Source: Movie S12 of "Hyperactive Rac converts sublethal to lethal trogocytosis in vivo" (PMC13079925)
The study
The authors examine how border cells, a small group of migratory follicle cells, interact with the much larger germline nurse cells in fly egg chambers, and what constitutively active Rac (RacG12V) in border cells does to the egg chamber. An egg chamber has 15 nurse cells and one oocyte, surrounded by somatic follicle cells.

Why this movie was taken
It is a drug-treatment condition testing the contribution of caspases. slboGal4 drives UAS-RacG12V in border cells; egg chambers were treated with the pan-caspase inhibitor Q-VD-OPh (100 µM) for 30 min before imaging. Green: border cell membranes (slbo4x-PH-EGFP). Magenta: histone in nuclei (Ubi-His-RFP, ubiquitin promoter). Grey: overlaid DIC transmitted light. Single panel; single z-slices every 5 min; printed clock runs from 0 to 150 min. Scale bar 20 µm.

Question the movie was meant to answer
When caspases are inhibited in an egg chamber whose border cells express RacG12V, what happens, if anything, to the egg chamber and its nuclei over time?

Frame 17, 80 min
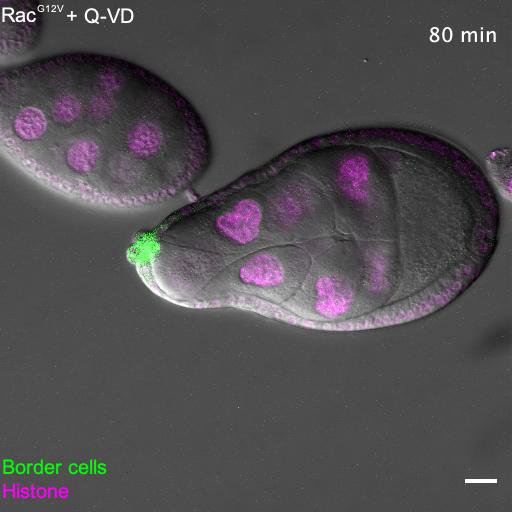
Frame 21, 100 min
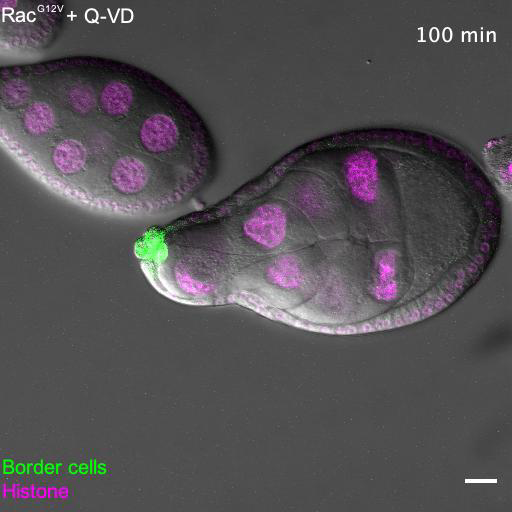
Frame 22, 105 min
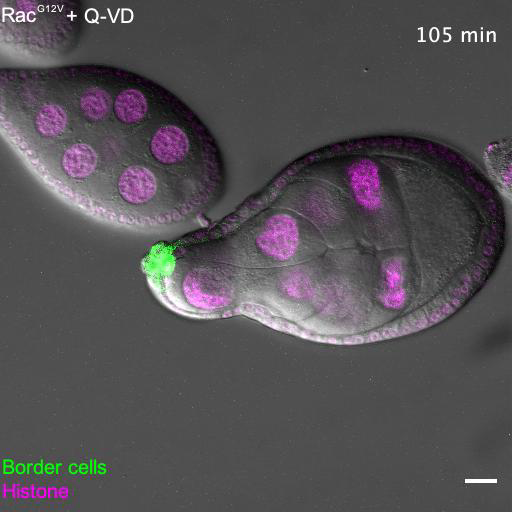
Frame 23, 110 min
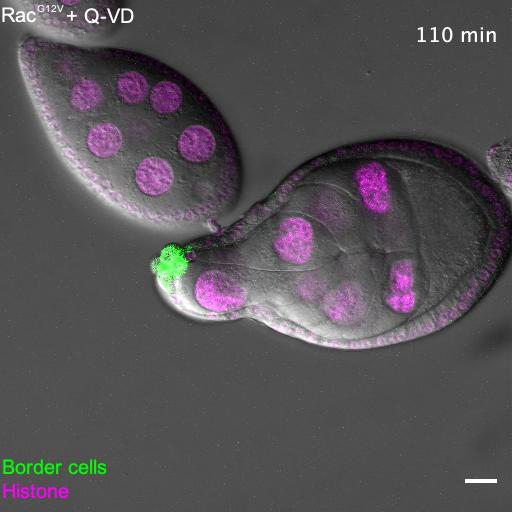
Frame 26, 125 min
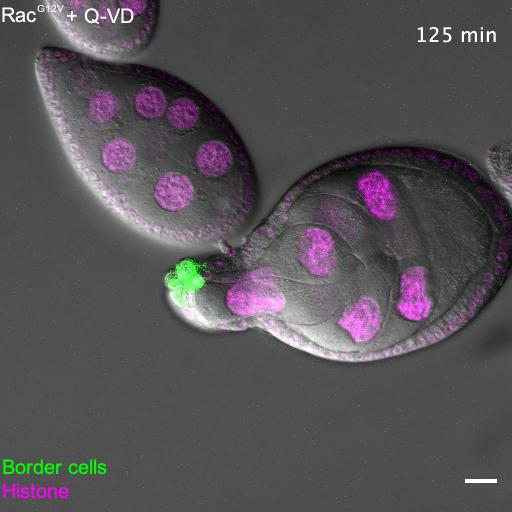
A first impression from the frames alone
The anterior constriction speeds up after a long slow phase, even with caspase inhibitor present. Frames: a shallow dip is present from about 20-40 min, and the neck becomes obvious from about 95-100 min. Widths from the notes give about 77 µm at 40, 74 at 80, 65 at 100 and roughly 40 at 150 min, so narrowing rises from about 0.1 to about 0.5 µm/min. Inference: this looks more like contractility switching on, or mechanical resistance failing, than uniform shrinkage, and it probably does not need caspases. Rotation of the chamber could distort single-slice widths.

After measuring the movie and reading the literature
Egg chamber's neck narrows early, slightly faster later
In one fly egg chamber kept in a cell-death blocker, the front end is slowly pinched into a knob while its contents, including one nurse cell nucleus, move backward through the neck; the pinching starts early and becomes only about one and a half times faster, and what drives it was not tested.

The tests this claim needs could not be run: no myosin or force readout, no 3D width, no LacZ with inhibitor, and one treated chamber. Cause and caspase independence are therefore untested; what follows describes 1 of 1 chamber.

Border cells with active Rac bite into nurse cells, and the germline normally shrinks before its chromatin condenses. Here, in a caspase inhibitor, the first reader saw a slow anterior constriction speeding up about fivefold near 80-100 min, and proposed contractility switching on or resistance failing.

The constriction is seen. From the stalk foot to the opposite notch, the neck goes from 90 µm at 20 min to 84 at 40, 72 at 80, 62 at 100 and 40 at 150. There is no near-stationary phase: it loses about 0.3 µm/min before 80 min and about 0.48 after. A straight line explains 98% of variance. Two segments fit better, and all five shape traces prefer a break (68-92 min), so a mild change is likely; the hand step is 1.5-fold, the automatic one 1.8-fold over a shorter range. Part of the late look is sample movement: at 100-110 min the notch deepens 3 µm between two frames, a nucleus comes into focus, and the field shifts.

The front lobe loses about 60% of its area, while the region behind it gains about 11% and the total falls about 7%, with errors of several percent. The body thins by 1.5 µm, then widens by nearly 7, though LacZ and S11 bodies also widen. One nucleus crosses the neck at about 125 min, well after the break. Gradual emptying of a tapered end is my best reading. Width squared is straighter than width, but a quadratic or a break fits better still, and constant volume loss fails. Geometry is thus plausible, not proved, and rising contractility stays open.

By eye, none of five other movies shows an equal slow neck. An anterior follicle-cell knob appears in 2 of 3 untreated RacG12V movies, S11 and S9; LacZ has no neck.

The source paper prints this chamber and its neck in Fig. 4H, states that shape changes persist with inhibitor, describes stretch-cell flow, and plots area change, averaged so that timing is lost. PMC7703951 offers a possible push, anterior-high pressure. What remains new is a time course and one nuclear transit.

Verdict: a visible, already published shape change with a weak speed-up; the switch is unsupported.

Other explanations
1) Contractility rising at about 80 min, about 25%: for, a break preferred in all five traces and geometric model not the best fit, follicle cells bunch at the neck; against, only a 1.5-fold step, about 0.3 µm/min already before it, no myosin label, n = 1. 2) Mechanical resistance failing, about 10%: for, one nucleus crosses the neck; against, it crosses at about 125 min, some 40 min after the break, with no sudden fall in width then. 3) Rotation, tilt or pressing by the neighbour as the main cause, about 10%: for, single slice, neighbour swings against the neck from about 110 min, notch jump at 105 min; against, narrowing begins by 25-40 min before contact and body diameter does not fall. It very probably contributes to late slopes, which makes even the 1.5-fold step uncertain. 4) Drug or culture effect, about 5%: undrugged LacZ does not neck and the neighbouring chamber in the same dish stays smooth, but it is younger and LacZ + Q-VD is missing.

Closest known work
PMC13079925 (opened, source; nearest): same chamber, visible neck, shape change with Q-VD, area loss. Left as new: only the neck's time course and one nucleus crossing it, in one chamber. PMC7703951 (opened in passages): nurse cell pressure is highest anteriorly and the basement membrane constrains nurse cells; suggests a push to the posterior, but concerns normal growth without a neck. PMC10335704 (opened in passages): basement membrane constriction affects border cell migration; no death, no neck. PMC3901126 (abstract only): early apoptotic shrinkage independent of caspase-3 in mammalian cells. PMC8330916 (abstract only): anterior follicle cells flatten as the germline grows, the reverse process.

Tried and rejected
Automatic minimum width after 105 min: unusable, the ray hits the body flank because the neighbour closes the gap. Automatic notch position in frames 1-3 and tip-to-notch before 20 min: unstable, excluded. Fivefold acceleration: not found. Constant volume loss from a cone: fails, BIC 76.2; width squared: better than a line, worse than quadratic or two segments. Uniform shrinkage: disfavoured, body diameter rises. But inscribed diameter also rises in LacZ (119 to 147 µm) and S11 (142 to 158 µm, near the frame edge), so a widening body is not specific to squeezing and may include growth. Equivalent slow neck in S7, S9, S10, S11, S13: none seen.

